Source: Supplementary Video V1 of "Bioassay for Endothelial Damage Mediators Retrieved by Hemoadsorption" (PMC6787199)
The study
The authors set up a culture assay with microvascular endothelial cells (clone C2-6, a spontaneously transformed line from embryonic rat brain). They use long-term video microscopy to test how protein fractions washed off a blood-adsorption cartridge, used on a patient with septic shock, affect growth and death of these cells.

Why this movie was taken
It is cited where the C2-6 line is introduced, to show how these cells behave in culture. No treatment is named for it, so the cells are probably untreated, but this is not stated. Single panel: phase contrast (grey) with a red fluorescence overlay, probably from an IncuCyte incubator microscope. The file has no detailed caption; red is most likely propidium iodide, which the paper uses to mark dead cells. The printed clock runs from day 0, 0:00 to day 3, 8:36 (101 frames, about 48 min apart if evenly spaced). Printed field 0.83 x 0.54 mm; scale bar 200 µm.

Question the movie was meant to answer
How do the number, shape and arrangement of these cells change over about three days in culture, and where and when does red signal appear?

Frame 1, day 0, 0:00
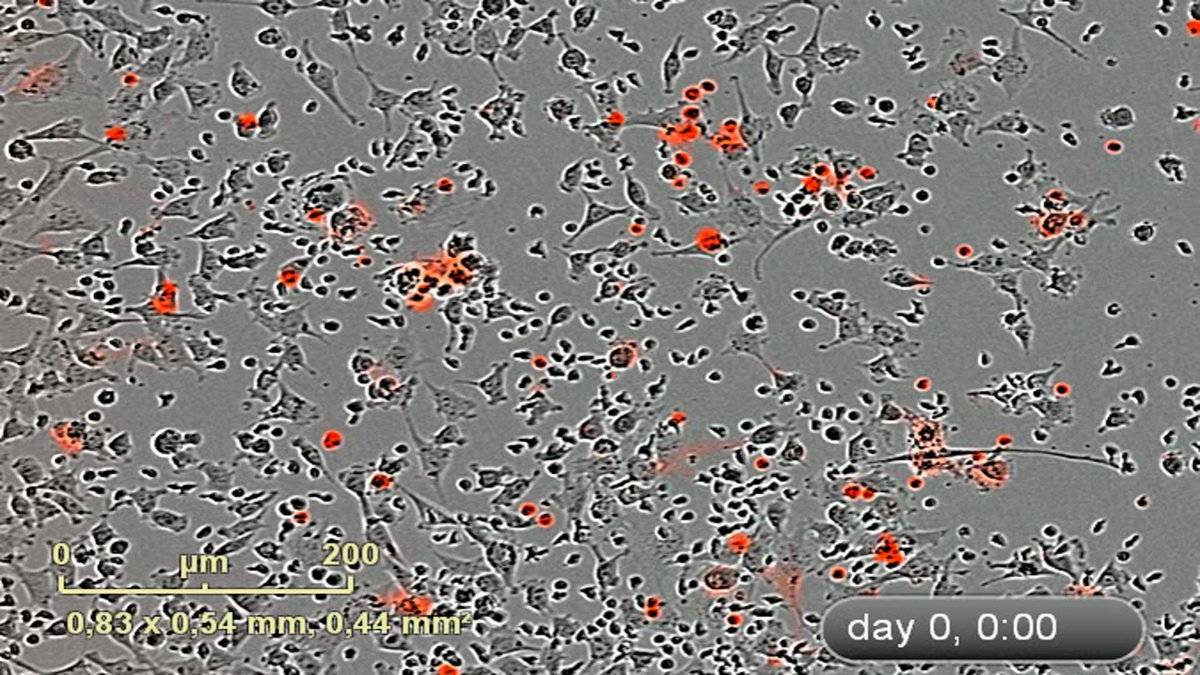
Brain microvascular endothelial cells normally line capillaries as a flat, tightly joined sheet. In culture, such cells attach, spread, migrate and divide until they meet neighbours. Because C2-6 is spontaneously transformed, its growth may be less restrained by contact. The balance of division and death is what the wider assay measures when septic-patient protein fractions are added. This movie probably shows the untreated baseline. If the fluorescence is propidium iodide, it reports cells whose plasma membrane has failed, letting the dye reach nucleic acids.

The culture now is sparse and mixed, far from a monolayer. Flattened polygonal or spindle cells, some 30–50 µm across, are anchored and extend tapering processes over bare substrate. Among them lie many compact bodies about 8–10 µm wide with bright phase halos, so they are thick and little spread. They could be recently seeded cells, dying cells or a second cell type; one frame cannot decide.

Death is already present: strong signal fills scattered compact bodies and several clumps, perhaps damaged during plating. Most compact bodies are unlabelled, so roundness alone does not mean membrane failure. Faint, diffuse signal over some spread cells is harder to read, and could be weak dye uptake, autofluorescence or dead material attached to or taken up by them.

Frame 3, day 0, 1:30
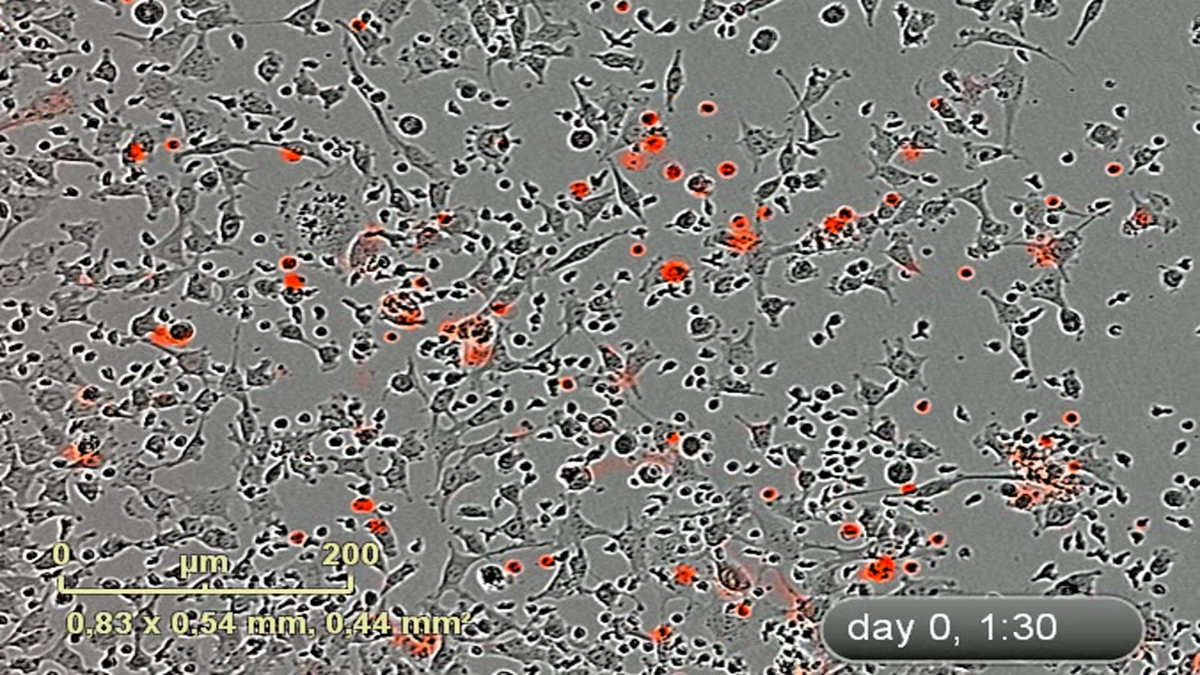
The culture is actively rearranging rather than visibly filling in: within 90 minutes spread cells change shape and position while bare substrate remains. Near the centre, spread cells lengthen into narrow spindles, as expected of migrating cells that use actin to push out the front and pull in the rear. A large granular cell beside the centre-left clump flattens to roughly 60 µm across by 0:45, so adhesion is still developing.

Isolated labelled bodies keep their relative positions, apart from a small shift of the whole field, fitting inert dead cells. Many unlabelled compact bodies regroup between frames; although I cannot track each one, this makes them less likely to be simply dying cells.

Aggregates are also dynamic. The central clump loosens into smaller groups, and two labelled clumps on the right merge around the long process, probably dragged by living cells. Several larger, round, unlabelled cells could be entering mitosis, but no division is resolved. Labelling shows no clear overall rise.

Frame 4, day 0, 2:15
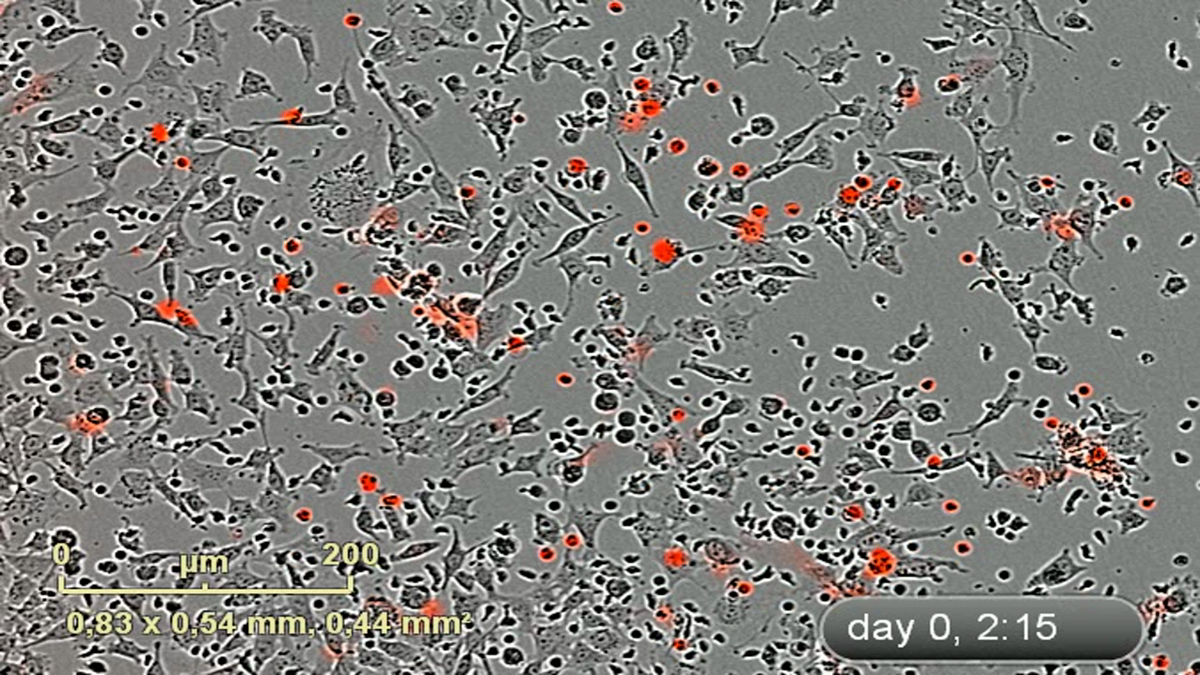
The first probable division appears in this interval, while the culture stays sparse. A large, unlabelled rounded cell low in the centre is replaced, near the same place, by two touching, slightly smaller round cells of similar size. This fits mitosis, where the actin cortex rounds the cell before a contractile ring splits it. With 45 minutes between frames, two neighbours meeting remains possible. Another large round cell, near the top, stays round.

Spread cells continue to migrate: polygonal cells near the centre vacate their positions, and a new spindle lies beside the two persistent ones, probably one of them elongated.

Labelled material is being handled by living cells. The centre-left clump loosens and its label stretches out beside a spread cell, while another strongly labelled mass sits on a cell that has sent out a thin new process. Adhesion or uptake of dead remains would both explain this. Most isolated labelled bodies stay put, and death shows no clear overall increase.

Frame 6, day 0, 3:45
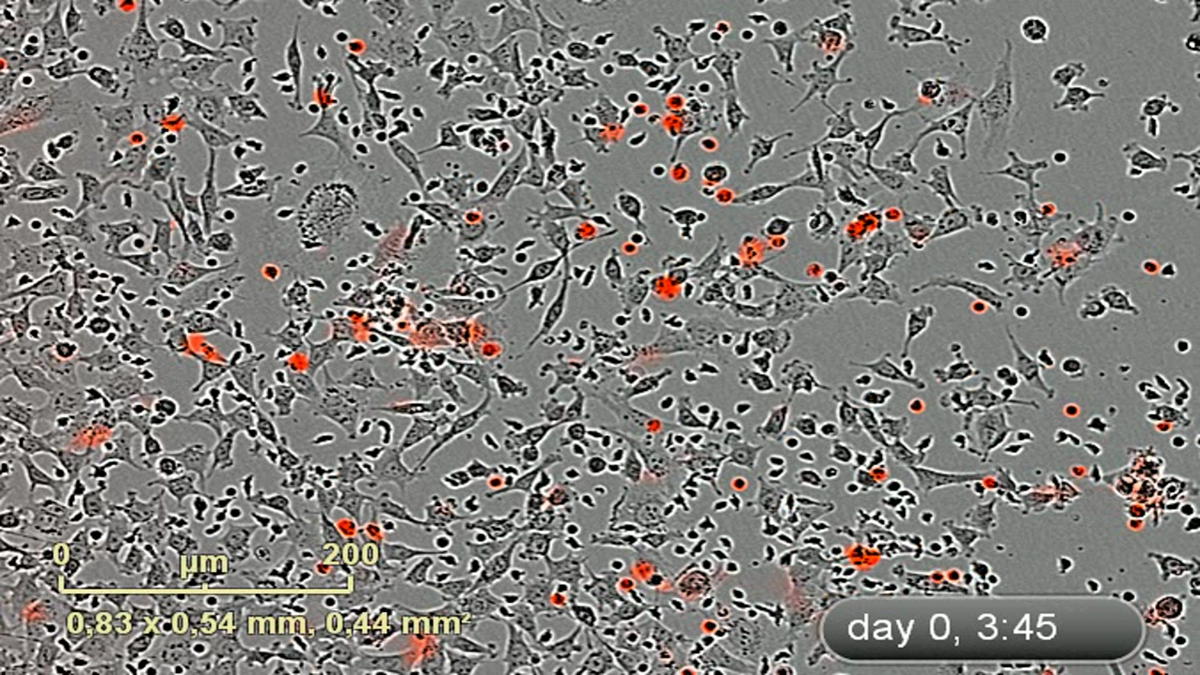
The spread cells are colonising bare substrate, mainly by migration. In the gap right of centre, nearly empty at 2:15, a curved elongated cell and several cells with processes now stand apart from their neighbours. Near the centre, slender spindles meet end to end, a contact that need not mean a lasting junction. In the large granular cell, the granule-rich centre tightens slightly, to about 45 µm with a sharper rim. Fine streaks around it suggest that a very flat lamella remains, so its contents gather without clear loss of spreading.

The small unlabelled cells look increasingly alive: many are now comma- or rod-shaped, and a group right of centre packs together by 3:00, then loosens by 3:45. This suggests active crawling and changing adhesion, though their identity remains open.

The probable daughter pair is not recognisable after 2:15. The cells may have flattened or separated, so that division stays unconfirmed.

On the far right, labelled debris gathers into a tighter clump and separates from a labelled patch beside it, probably pulled by attached living cells. Labelling shows no clear rise, so no new wave of membrane failure is evident.

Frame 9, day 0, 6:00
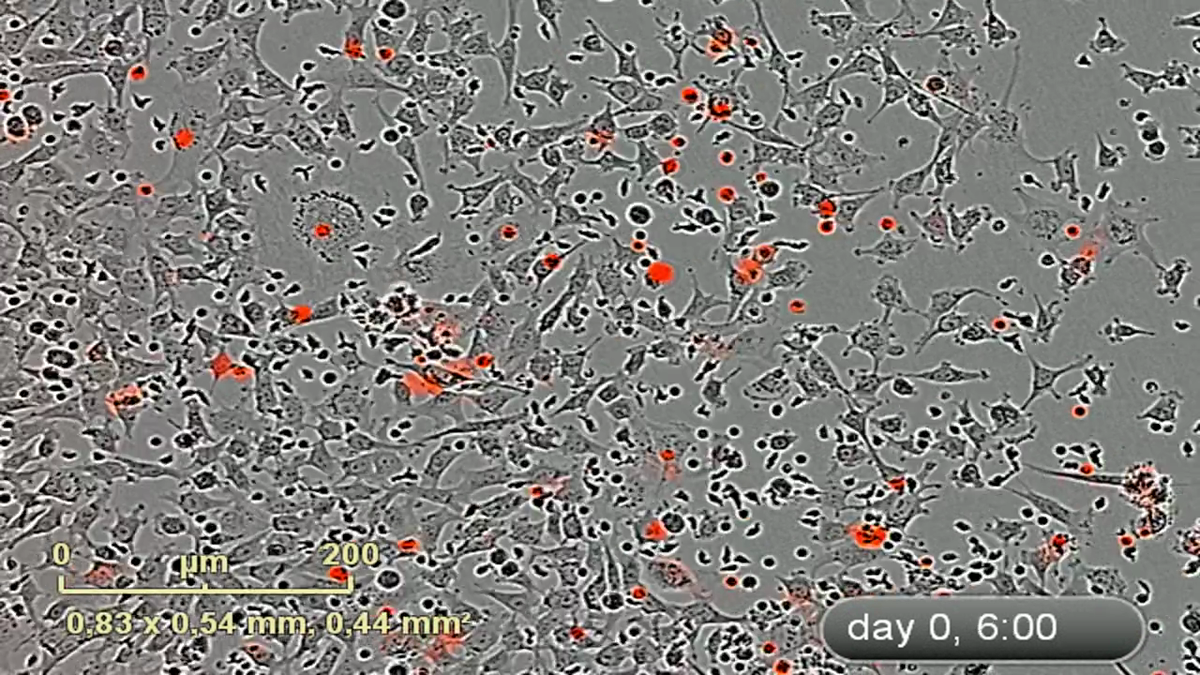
The spread cells are beginning to join into patches, most clearly below the central clump and toward the lower left, where separate spindles give way to broader, often parallel cells that touch. A gap beside the clump, open at 5:15, is largely crossed by spread cells at 6:00. Migration and flattening could explain this speed; division may contribute. Several large, dark, round unlabelled cells could be mitotic, but no split is resolved.

The large granular cell gives the best hint of debris uptake. A labelled body lying off its lower edge seems to approach it by 4:30, and from 5:15 a compact labelled spot sits within its outline. Engulfment is plausible, but the body could rest on top, or the cell's own nucleus could be labelled.

Some isolated labelled bodies on the right, previously stationary, have vanished, perhaps detached or collected by cells. Label in the central clump spreads into a cell-like patch, but total labelling shows no clear rise.

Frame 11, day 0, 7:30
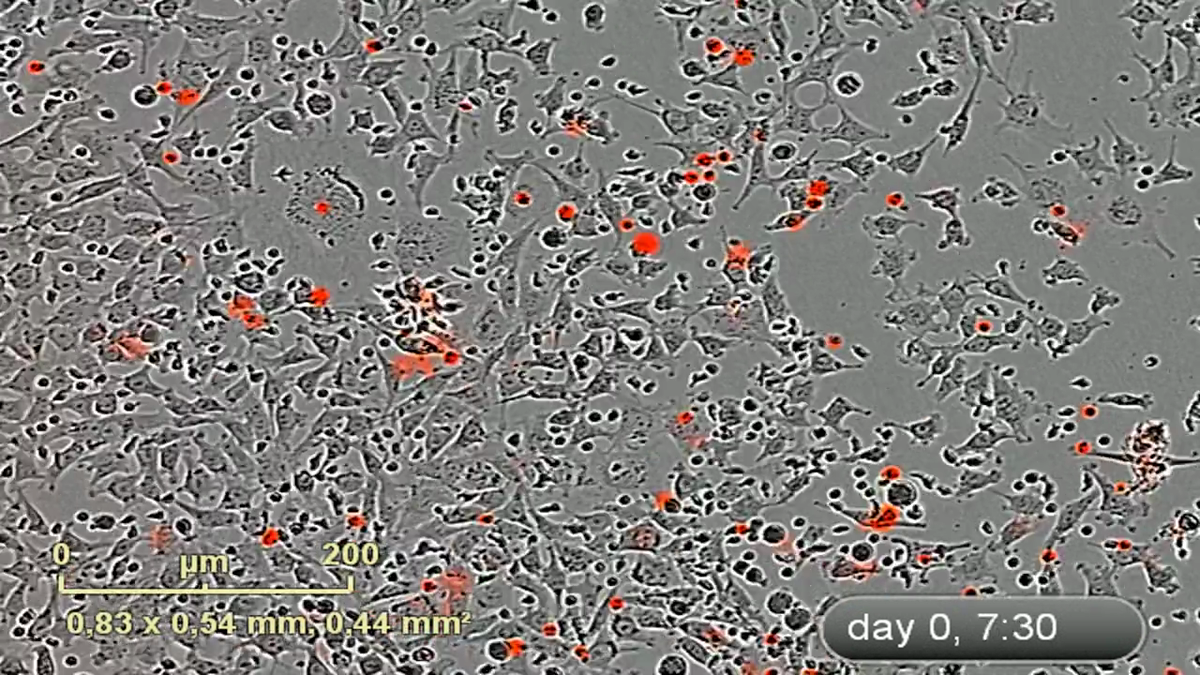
The spread cells are knitting into a more continuous sheet toward the lower left, where bare pockets present at 6:00 become mostly covered and broad, flattened cells touch along much of their borders. Migration and flattening probably account for most of this. Packing is uneven: right of centre the bare gap widens, and cells along its left side form a loose edge. They may be drawn toward neighbours by adhesion and actomyosin tension, or may simply have crawled away.

The granule-rich centre of the large granular cell broadens again, to about 53 µm, inside a wide, finely streaked lamella, so it remains flat and well spread. Its labelled spot stays within the outline throughout, making a chance overlap less likely but not separating uptake from surface attachment or nuclear labelling. Beside it, another broad granular cell has flattened by 7:30.

Two labelled masses left of the central clump draw somewhat closer, suggesting transport by attached living cells. More large, round, unlabelled cells stand out toward the lower right; some may be in mitosis, but no division is resolved. Labelling shows no clear rise.

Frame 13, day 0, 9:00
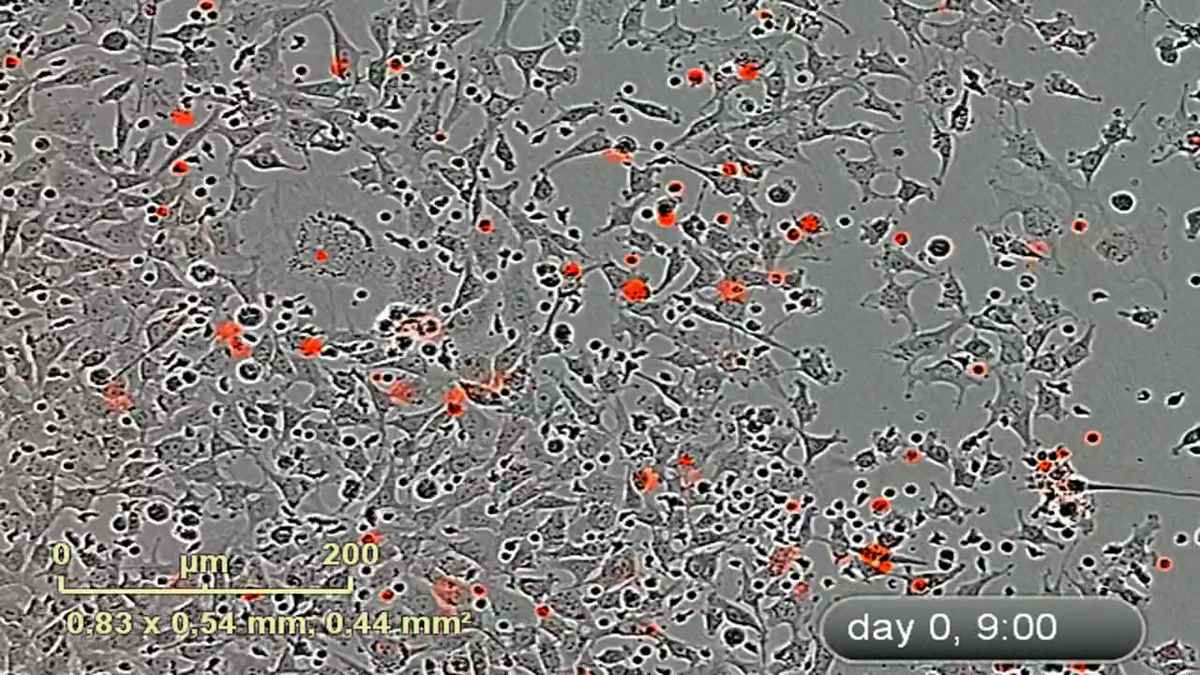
The culture is mainly remodelling, with a second probable division. Above and right of the central clump, a large, round, unlabelled cell beside a labelled body stays round through 8:15, and by 9:00 two touching, smaller round cells occupy its place. The labelled neighbour makes a good landmark, so mitosis is likely, though the split itself falls between frames.

The central clump breaks up: its compact cells become fewer and its label separates into patches lying on or beside spread cells below it. Living cells are probably pulling dead material apart as they crawl. Small unlabelled cells gather densely on the near side of the right-hand gap, again suggesting active, changing adhesion.

On the far right, the clump shifts roughly 60 µm along its long straight process, which largely keeps its place. What I called a process may therefore be an inert fibre that cells climb along. More label now sits in that clump, probably from nearby labelled bodies joining it; overall labelling shows no clear rise.

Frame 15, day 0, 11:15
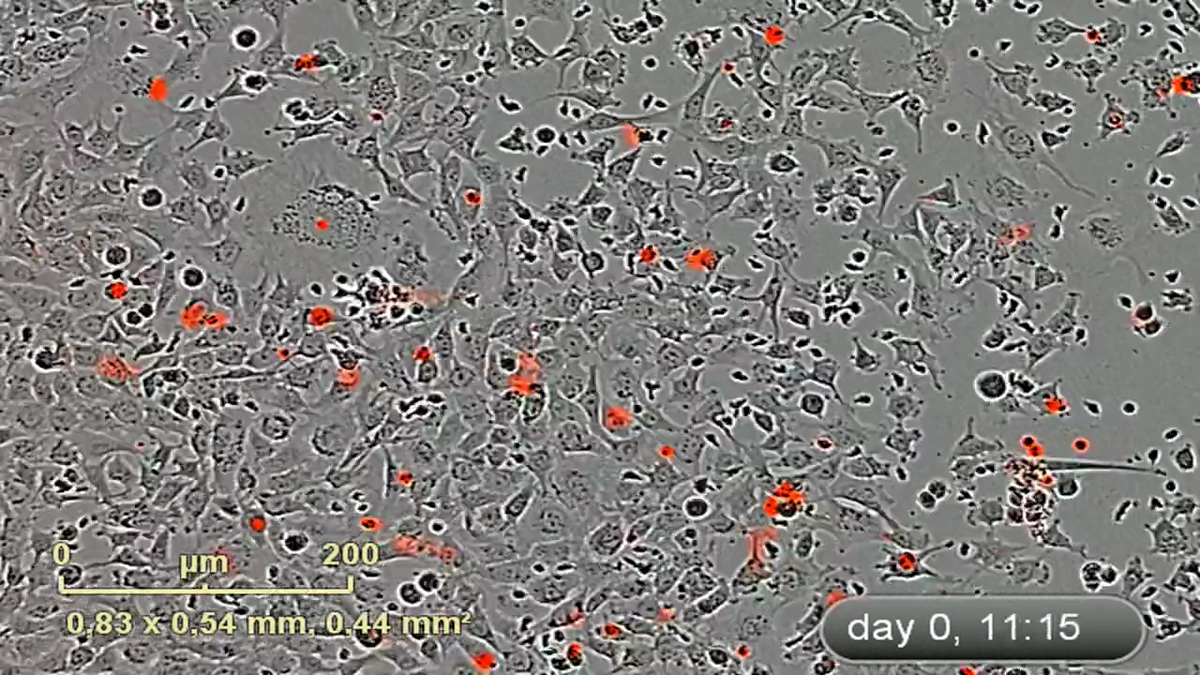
The culture has abruptly lost many of its loosely held cells. Between 9:00 and 10:30 the number of compact bodies drops by roughly 30%, and many isolated labelled ones vanish too. With the 9:45 time point absent, a medium change or wash is my best guess, though spontaneous detachment is possible. Separate labelled patches fall by about a quarter, but total labelled area hardly changes, because firmly attached clumps and cell-bound material remain. It also weakens my earlier reading that the small cells regrouped by crawling, since weakly attached bodies can drift.

The clearest division so far follows. On open ground beside the far-right clump, an isolated, round, unlabelled cell about 17 µm across stands ringed by fine attachments at 10:30. At 11:15 two touching, equal cells of about 13 µm occupy its place, with no neighbour that could have joined it. The split itself falls between frames.

The anchored cells stay and spread. Below and right of the centre, narrow spindles give way to broad, polygonal cells with visible nuclei and touching borders. The large granular cell keeps its labelled spot, which is therefore internal or firmly bound. Beside the right-hand gap, an irregular dark cell becomes large and round by 11:15, possibly entering mitosis.

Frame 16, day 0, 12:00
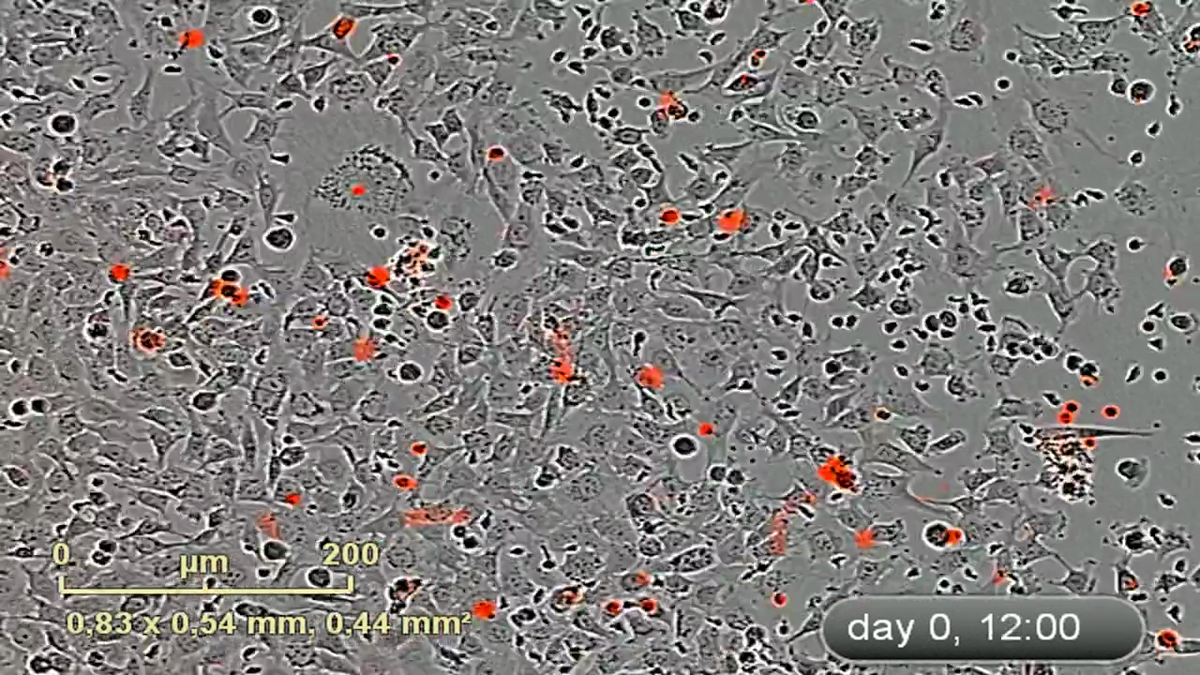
The anchored cells keep migrating within a sheet that closes little further, and some labelled material clearly travels with them. Allowing for a shift of the whole field, a labelled spindle in the lower left-centre moves roughly 15 µm relative to neighbouring labelled bodies. By 12:00 its label flanks a paler, nucleus-like region. A crawling cell with label outside its nucleus is probably alive and has taken up or bound dead material. The central clump's label is also drawn into a strip, and a strongly labelled mass moves closer to the compact clump beside the large granular cell.

At the lower right, a labelled cell with processes gives way to a large, round cell with label only along its side. If this is the same cell, it may be entering mitosis carrying debris, although rounding before death is possible. The round cell noted beside the right-hand gap is replaced by a cluster of compact bodies. Division, blebbing and drifting neighbours would all fit, so mitosis there remains unconfirmed. Overall labelling shows no clear rise.

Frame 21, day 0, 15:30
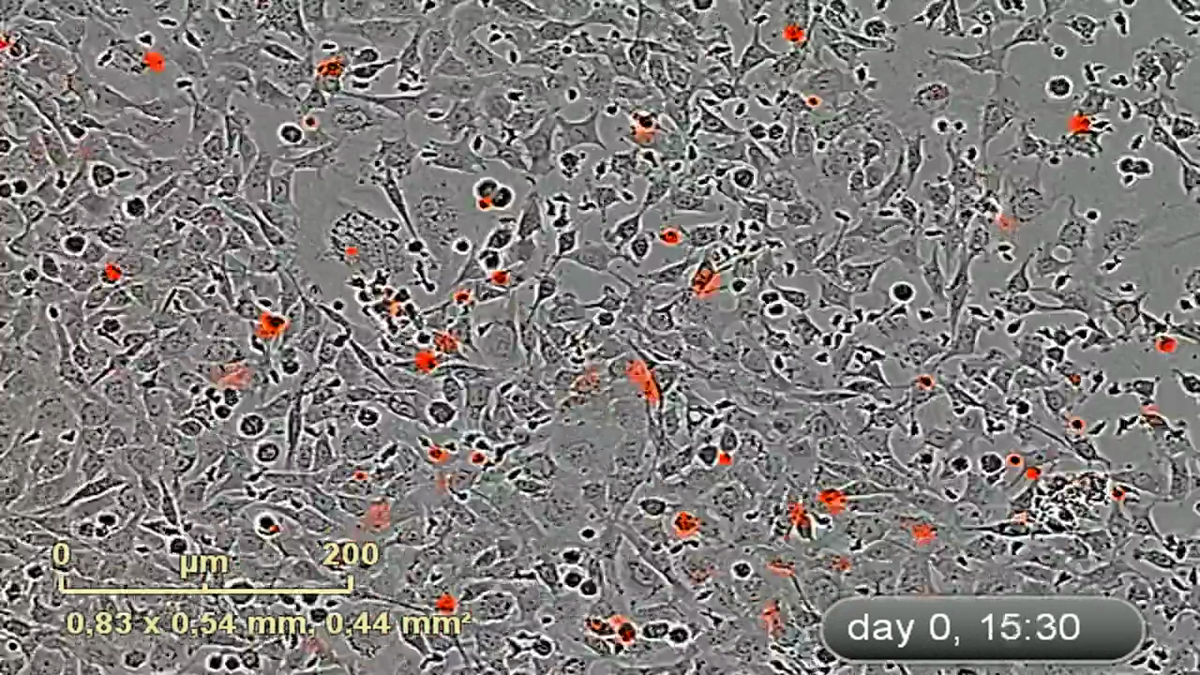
The anchored cells are filling more of the right-hand side, where spread cells with processes occupy ground that was bare at 12:00, though the far edge stays open. Migration probably dominates. More large round and touching paired unlabelled cells, notably at the lower left and upper right, suggest division contributes, but no split is resolved.

Living cells continue to sort dead material. The central strip divides by 12:30; its lower part then travels stepwise to a neighbouring labelled mass, and from 14:00 the two join along a spindle cell. The upper part spreads over a cell-like shape and fades, as dispersal or degradation of engulfed material would do.

One body below the centre is newly labelled at 12:30 and stays so. A large round unlabelled cell about 30 µm away disappears in the same interval, so this may be its death, or dead material that settled there. Elsewhere label is mostly redistributed, with no clear overall rise.

